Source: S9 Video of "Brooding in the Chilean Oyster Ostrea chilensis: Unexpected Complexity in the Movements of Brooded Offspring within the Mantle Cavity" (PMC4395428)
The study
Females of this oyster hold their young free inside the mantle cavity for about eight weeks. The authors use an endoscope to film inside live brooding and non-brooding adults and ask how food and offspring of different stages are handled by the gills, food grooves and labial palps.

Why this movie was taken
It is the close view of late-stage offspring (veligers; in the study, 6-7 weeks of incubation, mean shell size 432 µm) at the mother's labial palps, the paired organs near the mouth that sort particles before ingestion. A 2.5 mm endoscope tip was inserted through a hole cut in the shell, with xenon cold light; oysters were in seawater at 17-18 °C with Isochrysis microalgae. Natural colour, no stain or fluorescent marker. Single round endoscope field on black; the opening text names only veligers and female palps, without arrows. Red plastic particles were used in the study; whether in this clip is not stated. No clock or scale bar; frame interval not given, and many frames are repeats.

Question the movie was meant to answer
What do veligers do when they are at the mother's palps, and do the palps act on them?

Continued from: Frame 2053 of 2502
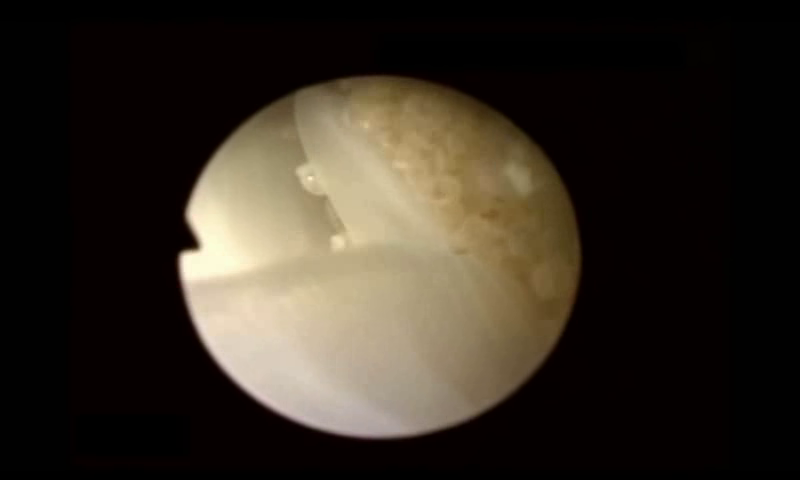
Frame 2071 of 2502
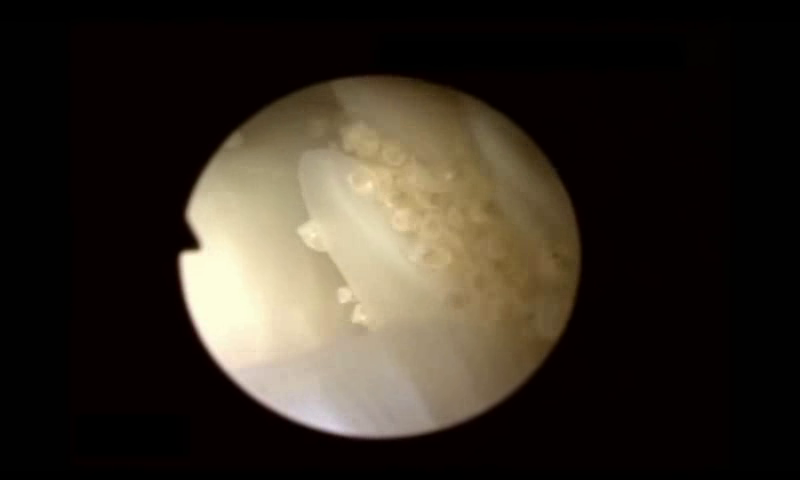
The bodies on the outer edge of the mother's lower palp now travel with it, adding little progress of their own. The palp and base tissue sink together in abrupt steps, as they had begun to do, which again suggests whole-tissue or endoscope movement. The larger body and the smaller one behind it keep nearly the same distance from each other and from the palp tip. This shows firm attachment, probably by mucus, but neither supports nor refutes ciliary transport over so short an interval. Another small body beside the base was probably uncovered, because the base tissue drops farther than the palp.

At the last step a broad pale surface, probably the upper palp, appears beyond the tip, and veligers lie between it and the lower palp. The inner crowd changes at the same moment into sharper, differently arranged animals. Because all this comes within a few frames, a change of view or missing footage explains it better than veliger movement. A few blurred bodies lie beyond the tip, but no veliger is seen crossing or being ingested.

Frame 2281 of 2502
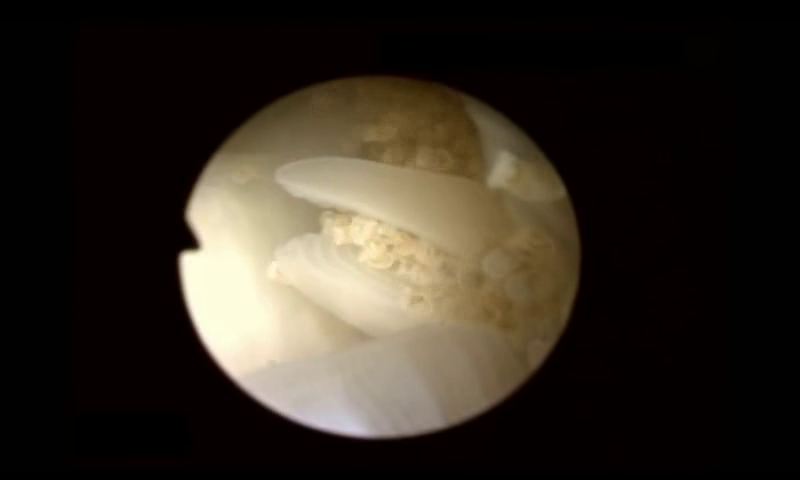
The mother lowers both palps outward together for a third time, and the veligers between them go down too, packed into a row. The base tissue stays nearly still, so palp muscle is the likely driver. The lower palp then rolls until its plicae show again, while the row lies against the upper palp and leaves the ridges near the tip mostly bare. This repetition suggests that a recurring palp movement gathers the offspring, with contact or mucus helping to hold them.

On the lower palp's outer edge, the larger body ends much nearer the tip, its distance from it roughly halved. The palp's rolling and foreshortening could explain part of that, so ciliary carriage is only modestly supported. The smaller bodies near the base advance little before going out of view. Another pale body appears beside this edge, moves out a little into the water, then is lost as the palp comes down, so it was probably adrift.

Beyond the upper palp, a large veliger crowd appears as the palp descends, probably uncovered. No ingestion is visible.

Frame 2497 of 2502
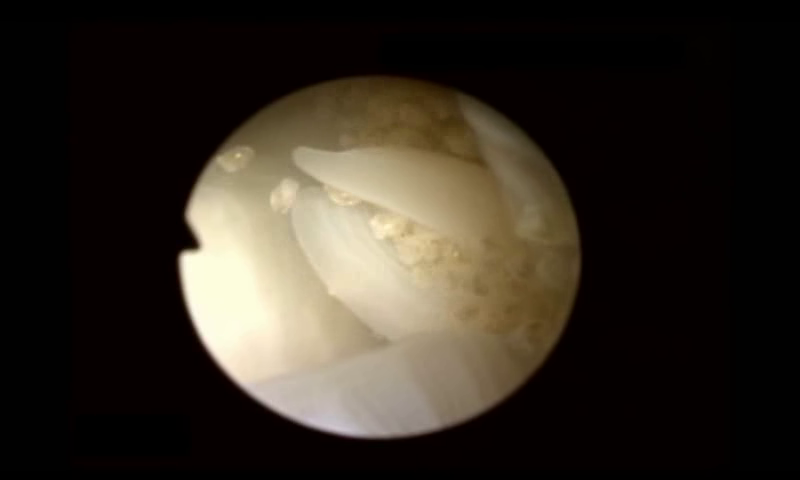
The mother's lower palp stays open for most of this interval, then swings inward late, repeating the closure seen before. Its tip rises and its plicae fade from view while the upper palp and base tissue hardly move, so palp muscle is again the likely driver. The veliger row, which had lain against the upper palp while members rearranged, now breaks near the tips: one stays in the narrowed slit and the rest lie deeper.

While both palps are nearly still, a veliger moves over the upper palp's smooth face, crosses its margin and settles in the row, again by cilia, current or swimming. Another leaves this palp's outer margin near its tip for open water.

The body carried along the lower palp's outer edge is hidden behind the tip for a while, then a knob reappears at the tip and comes into view as a whole veliger during the closure. It finally lies just outside the tip, apparently loosening. It is probably the same animal, so the edge route probably ends at the tip, but full release is not shown.

Overall, the palps visibly gather, confine and displace veligers. Ciliary carriage along the palp edge is probable, rejection is plausible, and no ingestion is seen.

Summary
The brooding mother's labial palps, muscular and ciliated flaps that in bivalves generally sort food before the mouth, repeatedly partition a free-moving crowd of late veligers. Times are frame numbers, since real time is unknown.

Veligers pack the gap between the palps, and again and again single ones cross the upper palp's smooth face and enter that gap (96-146, 661-691, 1391-1471, 1561-1591, 2331-2381). The lower palp swung inward as a blade, leaving offspring on both sides (by 277), and repeated similar closures later (805-901, 901-1213, 1555-1867, 2281-2497). Between closures it leaned outward or opened to show its plicae. Three times both palps lowered together with veligers rowed between them (589-637, 1339-1420, 2071-2281). The base tissue usually stayed nearly still, so palp muscle is the likely driver; abrupt whole-view shifts (1546-1551, 2046-2071) are not palp strokes.

A small chain of veligers climbed the lower palp's outer edge (1867-1951), and a following body ended at the palp tip (by 2491). The plicae near the tip often stayed bare.

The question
The movie answers this partly. Veligers gather between and around the palps, turn, change places and move from the smooth face into the gap, sometimes while the palps are almost still. One loops from the palp base into open water and back (1636-1706), so some move freely. Whether they swim is unresolved, because beating vela are not visible.

The palps do appear to act on them: they confine veligers in a row and carry them during joint lowering, and the crowd shifts ahead of the closing blade (1555-1867). Uncovering and hiding complicate other apparent transfers. Movement along the palp edge suggests ciliary carriage, perhaps helped by palp lengthening. No ingestion or clear expulsion is seen, but the mouth is not identified, so their eventual fate remains open. In the study's companion clip S13, labelled as palp cleaning, a clump of veligers is held at the closing palp tips and then comes away; nothing as clear happens here.

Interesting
1. Veligers cross the smooth face into the gap in one direction, and none is seen going back. In *Laternula elliptica*, cilia on this face carry particles onto the folded face (PMC9745791), so the mother may deliver offspring to her own palps. The pattern is clear, the cause a guess. Track live veligers, killed veligers and beads of the same size on this face.

2. A veliger chain climbs the lower palp's outer edge as a unit, and one body later sits at the tip. In *Laternula* a rejection tract runs along the palp's free margin (PMC9745791), so this could be mucociliary rejection, or a route returning offspring to the mantle cavity. Mucus and destination are guesses. Mucus staining and scanning electron microscopy of marginal cilia could separate these.

3. The lower palp repeats closing, leaning and opening. This may be a motor programme for clearing or moving large offspring, or a reaction to touch: *Laternula* palps roll when touched (PMC9745791), and both veligers and endoscope are possible stimuli. Repetition is clear, function uncertain. Compare stroke rates with and without veligers, after acclimation to the endoscope.

